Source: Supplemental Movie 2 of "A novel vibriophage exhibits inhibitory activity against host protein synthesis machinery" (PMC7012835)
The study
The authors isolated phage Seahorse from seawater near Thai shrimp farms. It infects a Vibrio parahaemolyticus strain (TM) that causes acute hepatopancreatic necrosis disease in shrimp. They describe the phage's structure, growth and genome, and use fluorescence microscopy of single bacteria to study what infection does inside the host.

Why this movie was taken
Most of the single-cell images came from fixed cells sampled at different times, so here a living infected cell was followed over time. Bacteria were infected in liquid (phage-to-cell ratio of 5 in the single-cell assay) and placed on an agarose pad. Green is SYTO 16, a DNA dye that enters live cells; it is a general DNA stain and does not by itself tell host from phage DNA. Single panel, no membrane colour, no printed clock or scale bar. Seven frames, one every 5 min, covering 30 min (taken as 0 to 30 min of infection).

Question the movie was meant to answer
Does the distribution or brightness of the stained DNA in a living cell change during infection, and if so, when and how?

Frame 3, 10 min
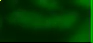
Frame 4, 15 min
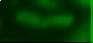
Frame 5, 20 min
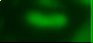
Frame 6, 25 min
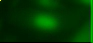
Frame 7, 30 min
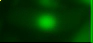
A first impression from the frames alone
Two nucleoid masses run segregation in reverse and fuse into one mid-cell mass, resembling a block of host protein synthesis. Seen: DNA bridges the gap at 10 min, tightens into two joined masses at 15 min, merges at 20 min, and forms one oval at 25 min and one nearly round mass at 30 min. Known: ongoing translation, and insertion of nascent membrane proteins while they are still being made, help keep bacterial nucleoids extended; translation inhibitors such as chloramphenicol compact nucleoids and can fuse close ones, whereas blocking transcription, after any early contraction, tends to leave them decondensed. Inference: a Seahorse product may shut off host translation early, so the DNA collapses without being cut up. A phage DNA-binding protein that condenses the nucleoid directly is the main alternative. The collapse is well under way by 15 to 20 min, so the responsible product would probably be an early one.

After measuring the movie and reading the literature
Two DNA masses collapse into one mid-cell ball
In the one whole phage-infected bacterium filmed, two DNA masses join and shrink over 30 minutes into a single bright ball near the middle of the cell, a change the authors already report and already attribute, by likeness to tetracycline-treated cells, to a probable block of protein synthesis that nobody measured.

What is untested comes first. Nobody measured protein synthesis in these infected cells, no phage protein was expressed alone, and the dye does not separate host from phage DNA. The claim about mechanism therefore rests on resemblance.

What is seen is clear, in one cell out of one that can be followed whole. It starts with two DNA masses and a gap. The gap fills by 10 min (0.95 of the dimmer mass, from 0.23), dips at 15 min (0.73) when two joined masses are visible, and is filled again at 20 min. End-to-end length then falls from 66 px at 10 min to 17 px at 30 min, while width barely changes. The cell's faint body keeps its length, so the DNA retracts rather than the cell shrinking. The peak rises about threefold, but total signal ends 1.4 to 2 times its start depending on the background chosen, so DNA amount is undecided. None of the three cropped neighbours forms a ball, although the top one narrows by a fifth.

The event and its interpretation are both in the source paper. Fig. 3d prints these frames, and the text describes condensation from 15 min to a mid-cell sphere. Fixed infected cells repeat the condensation, reaching about 37% at 30 min against none in controls; the other 63% show no blob. The authors ran the drug comparison the reader asked for, with tetracycline in place of chloramphenicol, and proposed early inhibition of translation.

The fusion step is not put into words in the passages read, but it has a known counterpart: chloramphenicol can fuse close nucleoids in E. coli and usually not distant ones. I first thought the tetracycline cells argued against translation block, because many keep two masses. Counting weakens that: 6 of 10 whole cells at 30-60 min have two and 4 have one. Infected cells at 45 min can also keep several, four and two in the two outlined. So one ball is neither required by infection nor excluded by tetracycline; spacing of the nucleoids at the start could explain both (inference).

Translation block remains the leading cause at about 50%, more likely partial or selective than complete, since the phage needs ribosomes for about 72 progeny (inference). A DNA-condensing phage protein, phage DNA in the mass, and loss of energy remain open; SYTOX exclusion in two clear cells rules out gross leakage only.

Verdict: real in this cell, already reported, mechanism unproven. Labelling nascent protein in infected cells, and time-lapse of tetracycline cells sorted by starting nucleoid distance, would decide it.

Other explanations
1) A phage protein that condenses or bridges host DNA directly, about 20%. For: ordered collapse to a ball; many ORFs have no assigned function. Against: none is identified or tested. Untested.
2) The mass is partly replicating phage DNA, about 12% as main cause. For: SYTO 16 stains both; integrated signal may rise 1.4- to 2-fold depending on background. Against: the mass is continuous from frame to frame; the signal fluctuates (0.72 to 1.47). Untested.
3) Loss of energy or membrane potential, about 10%. For: membrane-active toxin peptides are linked to nucleoid condensation. Against: SYTOX stays out of 2 of 2 clearly shown blob cells in Fig. 3c, which excludes gross leakage only. Untested.
4) Light damage or imaging artefact, about 5%. Against: no clipping, frames all differ, 0 of 3 cropped neighbours form a ball, and fixed cells show the same form. Limit: the top neighbour narrows by 20%, and neighbours' infection status is unknown.
5) Two sister cells rather than one, about 3%. Against: the DNA joins across the gap and Fig. 3d draws one outline.

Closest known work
PMC7012835 (opened): same movie, event and interpretation. Left over: the numbers here, and the fusion step, which is visible in Fig. 3d but not put into words.
PMC12187137 (opened, passages): nearest result for the fusion; chloramphenicol compacts and fuses close E. coli nucleoids, well-separated ones usually not. Differs: drug, not phage.
PMC4488752 (opened, passages): early contraction with chloramphenicol and rifampicin; cites van Helvoort 1996, 'Chloramphenicol causes fusion of separated nucleoids', whose full text PMC178188 was unavailable.
PMC12009437 (opened, passages): nucleoid collapse after transcription or translation block, continuing only with chloramphenicol.
PMC11205073 (opened, passages): tabulates drug effects, listing nucleoid fusion.
PMC13340011 (opened, passages): coliphage Tiny condenses its host's nucleoid; other phage and host.
PMC8544347 (opened, passages): toxin peptides and nucleoid condensation, basis for the energy rival.
PMC10914614 (search result only): early phiKZ protein that binds ribosomes; a precedent for mechanism.

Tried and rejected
Clipping and repeated or spliced frames: rejected, peak 201 and all consecutive frames differ. Global rescaling as the cause: rejected; the central peak above background rises 3.2-fold, while lower-right neighbour rises 1.2-fold and upper-right falls to 0.87. Cell shrinkage: not supported, faint full-length body persists.
My earlier statement that tetracycline cells mostly keep two masses: narrowed after counting, 6 of 10. My earlier limit of 1.4-fold on total signal: withdrawn, it depends on background. My earlier statement that neighbours do not change: narrowed, the top one narrows from 20 to 16 px.
Spread without a length threshold falls 18.9 to 6.6 px with background 48, but stops at 11.4 with background 32 because the faint cell body is included. Gap ratio at 25-30 min is meaningless with one mass. First script failed on import.

